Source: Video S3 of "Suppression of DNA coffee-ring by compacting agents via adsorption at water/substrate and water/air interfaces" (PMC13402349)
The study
The authors add positively charged DNA-compacting agents (poly-L-lysine, PLL, or spermine) to drops of DNA solution, let them dry on different glass substrates, and ask how this affects the pattern left behind. There are no cells; the sample is purified λ-phage DNA (48.5 kbp) in water.

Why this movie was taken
To watch one 0.8 µL sessile drop during evaporation on untreated hydrophobic borosilicate glass at room temperature. It contains 25 µg/mL λDNA already aggregated with 100 µM (in charge) PLL. Fluorescence microscopy, single panel; bright signal is DNA labelled with YOYO-1 (0.13 µM). The clock at top right is min:s from drop deposition, running 00:00 to 19:48; playback is accelerated. Scale bar 0.2 mm. From minute 4 the focus was manually positioned at the apex of the drying drop, so some changes in sharpness or brightness may come from refocusing. The last image is the fully dried deposit.

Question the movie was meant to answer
Where is the aggregated DNA located and how does it move while the drop evaporates, and where is it finally deposited?

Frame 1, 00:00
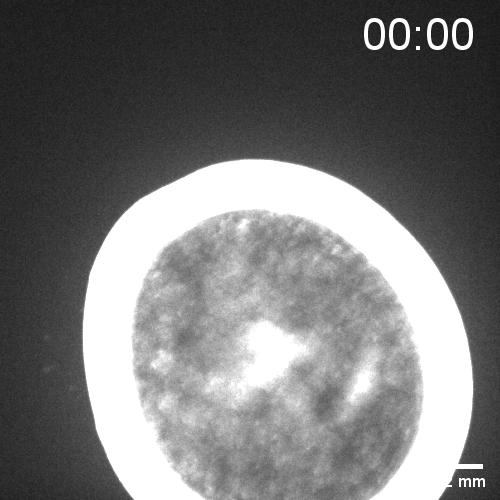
The sample is a water drop holding λ-phage DNA, long negatively charged chains already bundled by PLL. At 25 µg/mL the DNA carries roughly 75 µM phosphate, so 100 µM PLL charge slightly exceeds it; the chains should have lost their mutual repulsion and condensed into aggregates many molecules across. YOYO-1 reports where that DNA is. In other drying drops, a pinned contact line draws liquid outward to replace rapid losses at the edge and leaves a coffee ring. Recirculating surface-tension flows, sedimentation, capture by the falling air-water interface, adsorption to glass or a receding contact line can override that. The movie tests which of these carries aggregated DNA, and where it ends up.

At deposition the DNA is unevenly spread: mottled, cloudy signal fills the interior, with a large bright mass near the centre and a smaller elongated one beside it, as expected for aggregates of widely varying size, many out of focus. The drop's outline is smooth and slightly irregular. Its broad saturated rim is probably largely light bent or guided by the steep edge of a beaded drop, since evaporation has had no time to build a ring; it cannot yet be read as deposited DNA. A single frame shows no flow.

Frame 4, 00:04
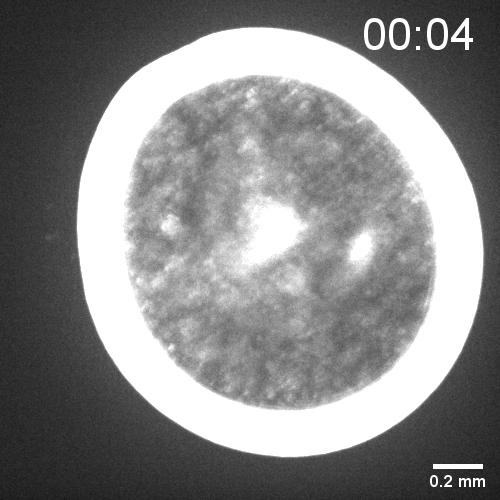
The drop is still settling on the glass while its liquid already moves the DNA-PLL aggregates. Over these four seconds the whole drop is repositioned in view together with specks on the glass, so that large shift is stage movement, not flow. Measured against the specks, the nearest edge has advanced slightly, and the drop has widened by about 4%, more in the first two seconds than in the next two. This probably reflects wetting after deposition, although a focus change could contribute. The contact line may therefore not yet be pinned.

Within the drop, the fine DNA mottling rearranges from moment to moment and the elongated bright mass looks shorter and more compact. Diffusion of aggregates this large is too slow for that; stirring left by deposition, perhaps with early convection, is likelier. The central mass largely keeps its shape while the mottling around it changes, so it may be partly light focused by the curved drop rather than DNA alone. The rim keeps its width, giving no sign of DNA building up there.

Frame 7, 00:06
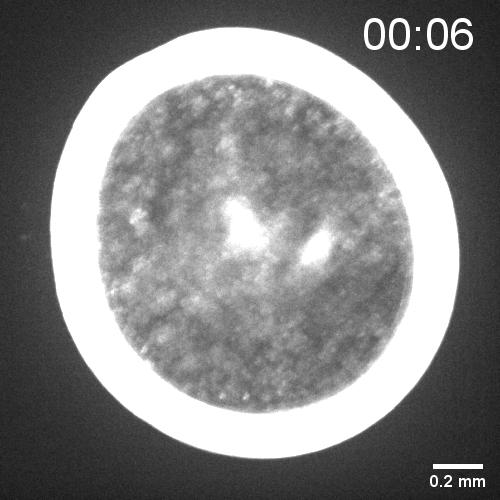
The drop has almost stopped spreading, but its liquid still carries aggregated DNA. Relative to a speck on the glass, which shifts with the stage, the contact line advances only a few micrometres, mainly on one side, and the diameter grows by less than 1%, so wetting is probably near its end.

The elongated DNA mass moves roughly 70 µm toward the central mass and looks broader, while a small cluster on the opposite side drifts some 40 µm outward. Flow carrying edge losses should average only about 1 µm/s in a drop this size that dries in about 20 minutes. These tens of micrometres per second in different directions fit residual deposition stirring better, perhaps with surface-tension recirculation.

The central mass shrinks and changes outline, so my earlier suggestion of focused light weakens; an aggregate rotating or changing depth is likelier. A spot beside the rim hardly moves, and the rim does not thicken, so DNA is not visibly collecting there.

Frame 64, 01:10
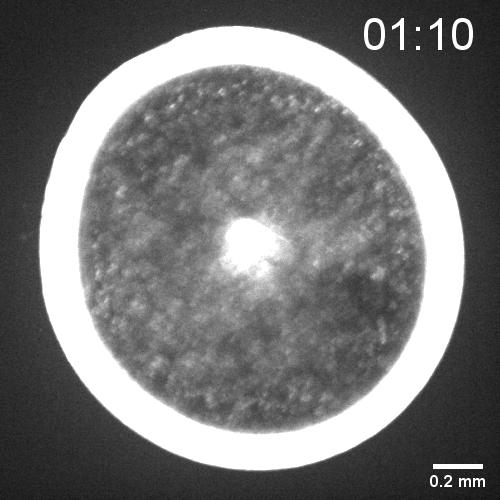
The drop keeps wetting the glass while its two bright masses converge into one at the centre. With the glass speck nearly fixed, the drop widens by 3-4%, asymmetrically and ever more slowly, so I was wrong that wetting was nearly over. The bright rim narrows by about a fifth, as expected if the drop flattens and its edge bends less light, although refocusing could contribute. That argues against DNA building up there.

The elongated mass meets the central one by about 00:28, forming a bar that then compacts into a rounder patch roughly 0.25 mm across. Sticky DNA-PLL aggregates brought together by inward flow and fusing would explain this, but so could overlap at different depths. The patch's central position also revives focused light, which I discounted too readily: two focal patches could merge as the drop becomes rounder.

Smaller aggregates stand out more distinctly just inside the rim and drift outward together at about 1 µm/s, as edge-feeding flow would carry them; those farther in barely share this. The rim's inner border retreats outward at the same pace, so weaker refraction could produce the same shift, and coffee-ring transport is not yet established.

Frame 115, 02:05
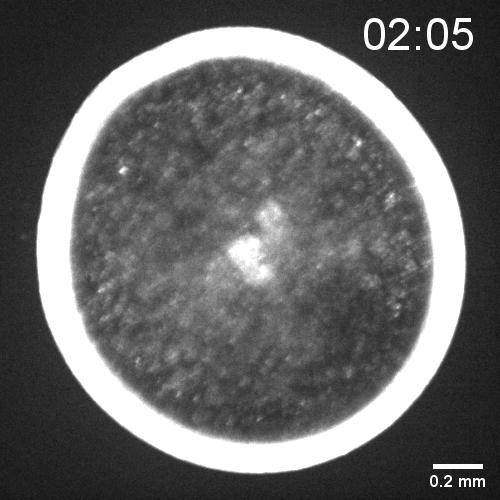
The contact line has nearly stopped moving while the drop probably flattens by evaporation. Measured against the glass speck, its outline grows by under 1%, yet its bright rim narrows by another 15-20%, as expected if a shallower edge bends less light; DNA collecting there should not thin it.

The central mass splits by about 01:19 into two patches that reach roughly 0.2 mm apart, then hold that spacing while the smaller fades and the larger dims into lumps. My fusion explanation for the earlier convergence is therefore weakened: sticky DNA-PLL aggregates that had joined would rarely part so cleanly. Overlap at different depths, or two focal patches formed by the curved drop, fits better, with dimming as the curvature or focus changes.

The fast stirring of the first seconds is gone, but aggregates near the rim still drift outward together at just under 1 µm/s. That matches the expected edge-feeding flow, but the rim's inner border shifts outward too, at a similar pace, so changing refraction may contribute. Those farther in move outward only about a quarter as fast.

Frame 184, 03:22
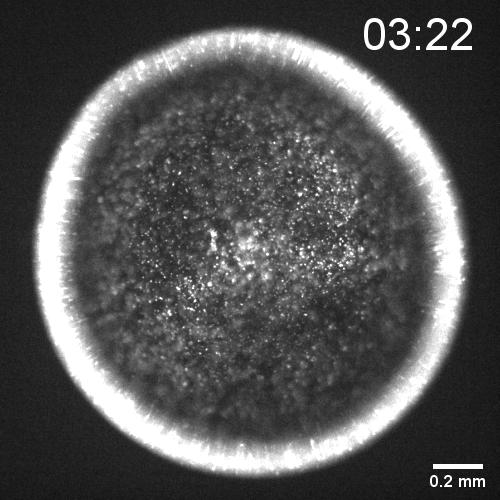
The drop holds its DNA as a dispersed suspension of small DNA-PLL aggregates, kept moving by an organised circulation, while its footprint stays essentially unchanged. Between 02:29 and 02:42, sharp YOYO-1 specks replace the mottling across the interior, and the once-crisp contact line then softens. So fast a change is a shift in focal plane, probably upward, not new condensation. When the contact line was sharp, few specks were, so most aggregates probably float above the glass rather than lie sedimented on it.

Once resolved, the aggregates stream across the middle and return along both flanks in a pair of opposed swirls, typically at about 3 µm/s and up to 6, with almost no net outward motion. That is several times the expected edge-feeding flow, so surface-tension or thermal convection probably drives it.

The central mass resolves into a crowd of separate aggregates. This contradicts my focused-light reading: a loose swarm reshaped by flow could both merge and split.

By 03:22 sharp aggregates occupy mainly the inner part of the drop, surrounded by blurred ones. A higher plane cutting a narrower part of the dome would do this without inward transport. The rim turns streaky and grainy, but defocus prevents reading this as deposition.

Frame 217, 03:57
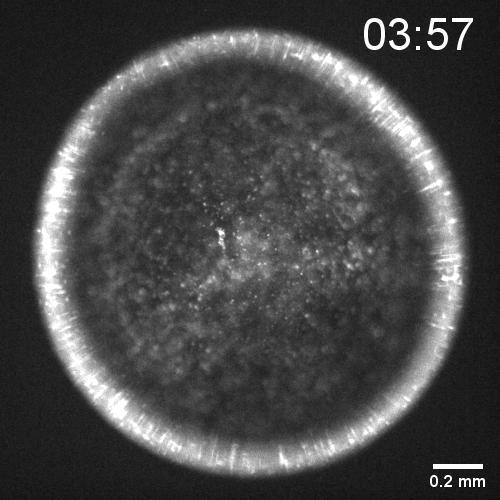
The drop keeps a pinned footprint while its DNA-PLL aggregates stay suspended, with those at the edge now behaving differently from those inside. Sharp YOYO-1 specks spread across most of the interior until about 03:33, then mostly blur together by 03:40 as the rim dims; such an abrupt change fits another refocus, probably toward the apex, not dissolution or settling. The specks still sharp lie mainly near the centre, as expected where a plane cuts only the top of the dome. They could be at the air-water interface or just below it.

One elongated cluster stays sharp and is carried roughly 90 µm toward the centre in about 13 s, near 7 µm/s, then drifts most of the way back more slowly. Convection through the middle of the drop is therefore still brisk and unsteady, while the denser bands that survive around it show that mixing is incomplete.

At the rim, several radial streaks hold their positions from 03:40 onward. They are probably aggregates stretched optically by the steep edge, and their stillness suggests that some DNA is held there, on glass or interface. Sustained accumulation is not yet shown.

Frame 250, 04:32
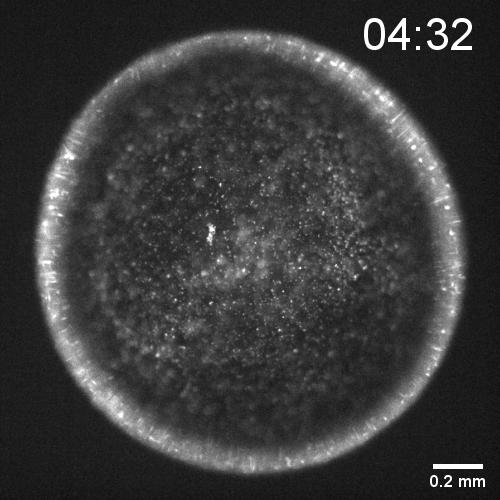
The drop keeps its DNA mostly in suspension, with more DNA-PLL aggregates now resolved around the apex and still no build-up at the edge. The footprint holds within about 1%, so evaporation is probably lowering the dome over a pinned contact line. Most YOYO-1 specks sharpen abruptly by 04:04, which fits refocusing, not new aggregation. They then stay sharp over a broad central region, with blurred aggregates outside and among them. A curved layer at the falling air-water interface would look like this, but so would suspended aggregates just beneath it.

The paired swirls have given way to one dominant swirl: aggregates circulate in a common rotational sense at about 2-3 µm/s, fastest across the drop's middle, with no net outward march. The bright cluster drifts about 40 µm between 04:04 and 04:32, near 1.5 µm/s, in that same circulation. Uneven patches persist, though less banded.

The rim dims and narrows by roughly a third, partly through refocusing, and many of its streaks shorten or fade, so my inference that their stillness marked held DNA is weakened.

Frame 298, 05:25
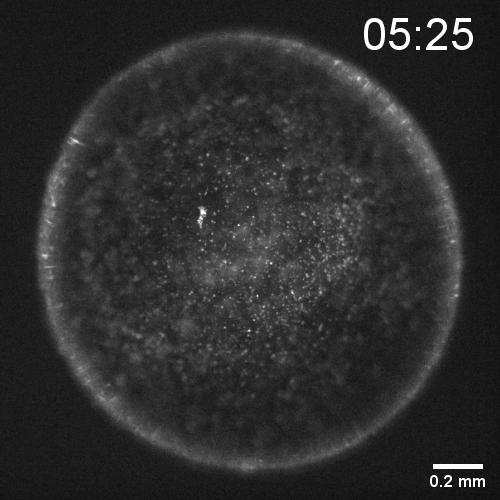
The drop keeps its DNA-PLL aggregates suspended or at its upper surface, while its footprint stays constant within about 1% and its dome presumably sinks. Sharp YOYO-1 specks fade steadily from the outer interior and persist mainly around the centre and on one flank, without an abrupt refocus. A curved, falling air-water interface carrying aggregates through a nearly fixed focal plane would produce this shrinking sharp zone. This modestly favours interface-held DNA, but aggregates just beneath it or small focus adjustments remain possible.

The single swirl continues in the same sense and slows from about 2 to 1 µm/s. It carries the bright cluster, still sharp, about 80 µm, partly outward. Aggregates as a whole show no net outward motion, although blurred ones appear slightly closer to the edge; weaker refraction could explain that.

The rim dims gradually and narrows by roughly a third, opposite to what DNA build-up should do, though defocus can hide deposits. One bright streak stays almost fixed there from 04:41, so isolated aggregates may be held at the edge, but no coffee ring is evident.

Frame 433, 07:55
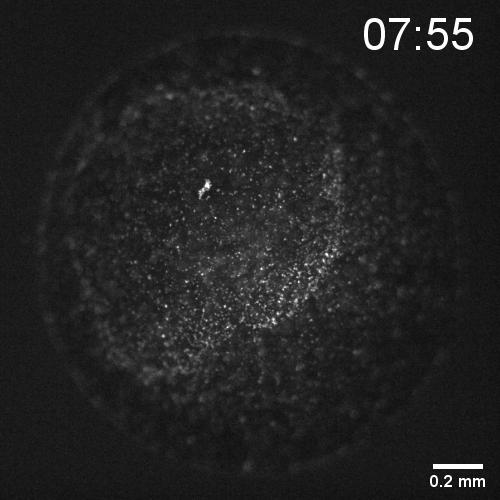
The drop appears to be gathering its DNA-PLL aggregates into a slowly turning layer near the apex rather than at its pinned edge. A patchy, dense population becomes a crowded arc with an abrupt, off-centre boundary on one flank. A focal plane cutting a smooth dome should not make such a lopsided border, so flow has probably shaped it. The densest patch shifts around the drop in the same rotational sense as the large cluster, which travels about 110 µm at 0.7 µm/s, partly outward. A gentle swirl at or under the air-water interface would explain both.

Sharp YOYO-1 specks spread widely by 06:16 and 07:06, then dim again. My shrinking-zone argument for interface-held DNA is therefore weaker: repeated refocusing after a sinking apex fits, but aggregates just below it remain possible.

The rim nearly vanishes and its fixed streak fades, as expected if the flattening edge guides less light. Defocus may contribute, but no coffee ring is visible.

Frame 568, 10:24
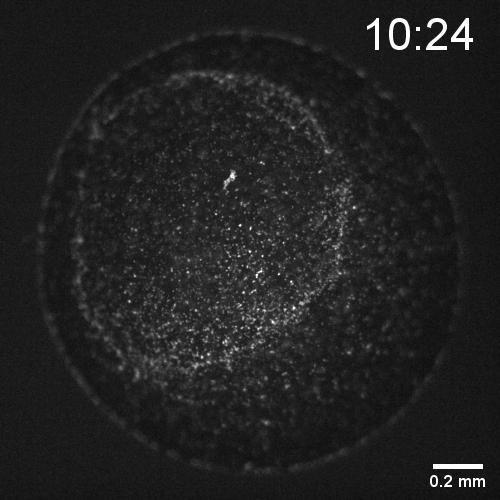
The drop now holds its DNA-PLL aggregates in at least two populations: a dense upper layer and a scattering near the glass. When focus briefly drops to the contact line at 08:19, sharp YOYO-1 specks cover the whole footprint, while the dense arc and large cluster blur. Few specks were sharp at that level around 02:29, so settling or adsorption has probably added DNA there. My statement that most aggregates float above the glass therefore needs qualifying.

Refocused upward, the arc extends into a nearly closed, off-centre outline about 1.1 mm across, with a thin, sharpening border. This looks like a raft collected at the air-water interface, though a layer just beneath it remains possible. The cluster travels about 110 µm around the drop at nearly constant radius, slowing to about 0.5 µm/s, and the densest patch shifts in the same sense, supporting a weakening swirl.

The footprint stays pinned. Its edge carries only a thin line of specks at 08:19, so some DNA sits there, but no thick coffee ring.

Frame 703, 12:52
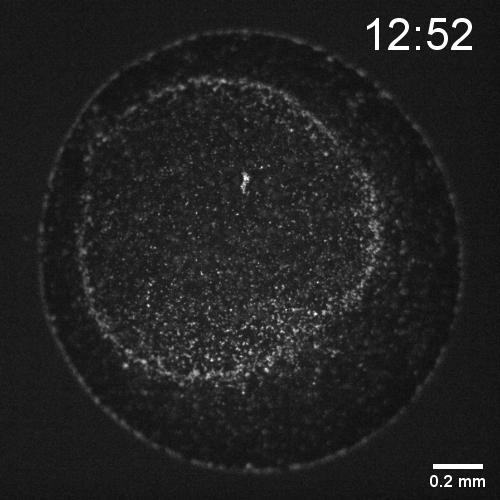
The upper layer of DNA-PLL aggregates is now spreading and becoming rounder, and shifting toward the drop's centre inside a contact line that stays pinned. The outline fills in its flattened flank and widens from about 1.1 to 1.2 mm. That flank advances roughly 110 µm, while the opposite border moves only 20-30 µm inward. A bright aggregate that marked the border at 11:13 ends up inside it, so aggregates now lie beyond it, moved outward or newly captured by the falling air-water interface.

The large cluster drifts about 60 µm at 0.4 µm/s, close to the layer's own shift. The densest patch also moves that way although it lies across the drop's centre, so the swirl I inferred has largely given way to translation.

The contact line sharpens while the layer stays sharp, as expected if the drop flattens and brings the two closer in height. The edge remains a thin, beaded line, so some DNA sits there but no coffee ring is growing visibly. Blurred aggregates outside the layer dim, through capture or defocus.

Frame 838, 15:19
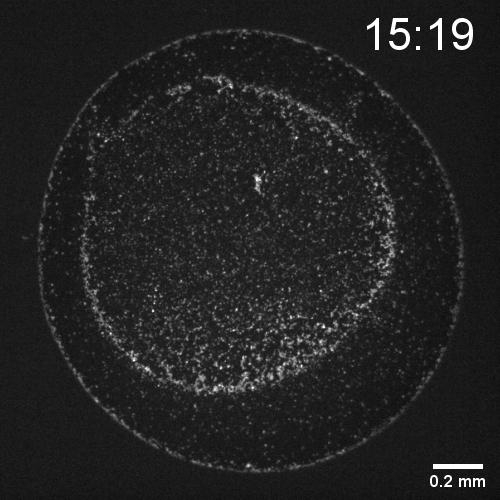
The upper layer of DNA-PLL aggregates is being stretched toward its wider margin, while the contact line stays pinned. Its facing border advances about 55 µm, the large cluster about 50 µm and aggregates near the opposite side only about 20 µm; that border barely moves. "Translation" in my last note was therefore too simple: the layer is widening unevenly, to about 1.24 mm. The cluster slows from about 0.4 to 0.25 µm/s, so this motion is weakening. Outward interfacial flow could drive it, with the slow side held by cohesion or contact, but I am guessing.

The straggling flank tightens into a sharper border, whereas another stretch breaks into clumps and gaps. Sticky aggregates joining locally as the border is pulled would explain both.

Fine specks outside the layer sharpen alongside the contact line, probably because the flattening drop brings the layer and the near-glass population into one focal range. The edge remains a thin, beaded line, so most visible DNA still lies inside it.

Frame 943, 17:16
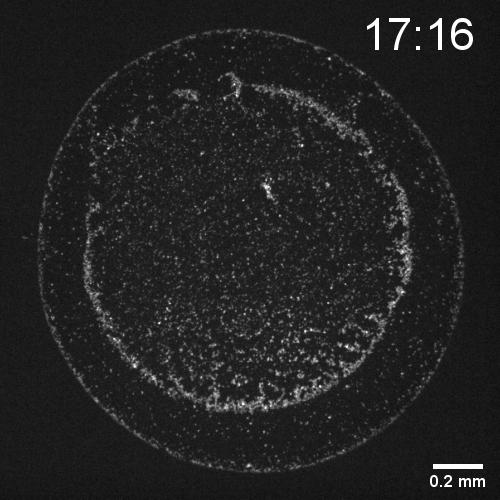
The upper layer of DNA-PLL aggregates is being carried outward faster and pulled apart inside a pinned contact line. Its wide flank advances about 65-75 µm, and over 100 µm where it had been flat, while the opposite side stays put or shifts slightly inward. The layer is now about 1.3 mm across. The large cluster travels about 50 µm, near 0.4 µm/s, so my "weakening" motion was wrong. In other pinned drops, outward flow quickens as the liquid thins, and that is the likeliest driver here.

The dense patch behind the advancing border opens into strands and voids while the border tightens into a narrow band. On the slow side, gaps between clumps widen. Sticky aggregates cohering while the layer stretches would do both.

Several specks outside the layer, and a bright one at its slow flank, keep their positions, so they are probably adsorbed to glass as the layer slides above. The contact line does not visibly gain DNA; the layer is nearer, but still roughly 0.2 mm inside it.

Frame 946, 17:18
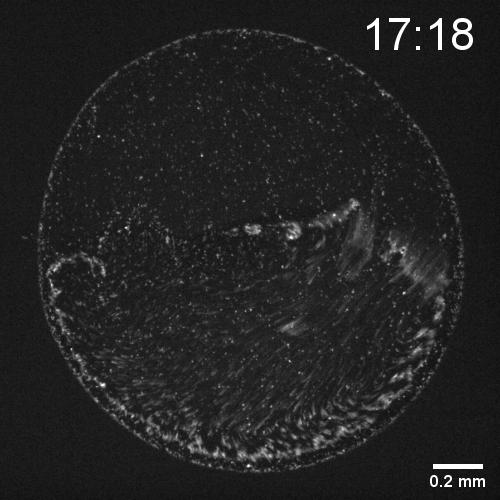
The drop lets go of the glass on one side, and the retreating liquid probably sweeps the upper layer of DNA-PLL aggregates across the footprint. In two seconds the layer's formerly slow border crosses roughly 0.55 mm, leaving that half nearly stripped, while its wide front is pushed about 190 µm outward to within some 60 µm of the edge. The large cluster probably moves about 0.55 mm too, hundreds of times faster than before; aggregates smear into curved streaks during exposure, and the torn flanks curl.

Depinning is the likeliest cause. Drying drops typically alternate between pinning and sudden slip (PMC5895805), and liquid leaving one side would swell the other and push its front outward. A surface-tension imbalance from a ruptured aggregate film could also pull, and the trigger is not visible. Evaporation-fed outward flow, my likeliest driver last time, cannot explain this one-sided burst.

Many specks in the emptied half sat at the same places before, so they are bound to the glass. The thin speck line at the old edge has not visibly gained DNA and may now only mark where the contact line was. If the liquid itself moved, the sweep cannot tell surface-held DNA from DNA suspended just beneath.

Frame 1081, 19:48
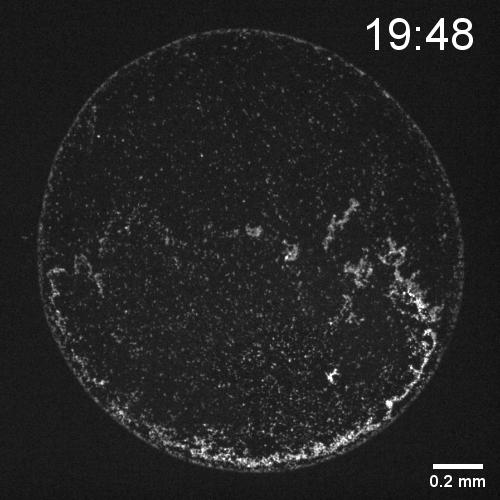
The drop dries inward from its emptied side and leaves most of its upper-layer DNA as a lopsided crescent rather than a uniform coffee ring. The burst is over by 17:20: aggregates are sharp again, and DNA-PLL clumps along the trailing border stay where it left them. Specks in the emptied half no longer move, so that half is probably dry. Aggregates keep rearranging only in the rest, bounded by a faint dark line that retreats toward the crescent; the mobile area shrinks from nearly 40% of the footprint around 17:45 to 25% by 18:20 and 15% by 19:00, and vanishes by about 19:20. In the companion drop on hydrophilic glass, the same dark line encloses the last moving aggregates. It is therefore most likely the receding contact line, which supports depinning as the cause of the burst.

The shrinking pool still sorts its DNA. It carries the probable large cluster about 270 µm by 18:46, then turns it and moves it about another 110 µm before it stops. Scattered aggregates gather into strands, while part of the front tightens into a filament, probably drawn together by capillary forces and stickiness. The front stops roughly 50 µm inside the original edge. Glass-bound specks remain across the whole footprint, with a thin line at that edge.

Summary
PLL neutralises λDNA's phosphate charge, so the DNA enters the drop as sticky aggregates rather than free coils. Wetting widens the footprint slightly until about 02:05 (diameter about 1.7 mm), and then it stays essentially fixed until 17:16. Once resolved at 02:43, most YOYO-1-labelled aggregates are suspended or near the apex, circulating at about 3 µm/s in paired swirls and, by 04:06, in one dominant swirl that slows to about 1 µm/s, with no net outward march. From about 07:55 many gather in a turning upper layer, which by 10:24 is a nearly closed, off-centre raft about 1.1 mm across, probably at the air-water interface; in other drops a falling surface captures particles that diffuse too slowly to escape it (PMC4835725). Other aggregates are fixed to the glass by about 08:08. The raft widens unevenly to 1.3 mm by 17:16 and opens gaps. Between 17:16 and 17:18 the drop probably depins on one side, and the raft's slow border is swept about 0.55 mm. The remaining pool then shrinks until motion ends by about 19:20, leaving a lopsided crescent, interior strands, scattered specks and a thin edge line. Evaporation surely thins the drop, but its height is never seen.

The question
The movie answers partly. Where the DNA ends up is clear: at 19:48 the brightest deposit is a one-sided crescent just inside the original edge, with clumps and strands inside it, specks over the whole footprint and only a thin edge line. Lateral movement is also clear: convective swirls, uneven widening (10:24-17:16), the sweep at 17:16-17:18, then a retreating pool. Aggregates near the rim drift outward at about 1 µm/s until about 02:30, but changing refraction may cause that. Height is less certain. When focus drops to the glass at 08:08-08:23 the raft blurs, and it later slides past fixed specks, so it lies above glass-bound DNA; a top view with manual refocusing cannot exclude a layer just beneath the surface. Early rim brightness (00:00-02:05) is mainly optical and does not show deposition.

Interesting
1. The final sweep moves the raft hundreds of times faster than its earlier drift, and the half it leaves is motionless at once. One-sided depinning fits best, because a dark boundary enclosing all further motion then retreats, as in the hydrophilic drop. I am fairly sure that half dries, but not whether weak pinning or raft rupture starts it. High-speed side-view or interference imaging would show the order; repeat drops would show whether direction is random.

2. The raft has a tight border that narrows as it advances, gaps behind it, and finally strands and a filament. DNA-PLL aggregates may form a cohesive, weakly elastic film at the interface. I am moderately sure of cohesion; flow alone could focus a border. Interfacial rheology, or varying PLL charge and salt, would test it.

3. Specks fixed by about 08:08 are still in place at the end, though not detectable there around 02:40, so some DNA escapes the final flow by binding glass. I am sure they are held, but not whether settling or charge attraction brings them there. Total internal reflection imaging, inverted drops and PEG-coated glass would separate these.

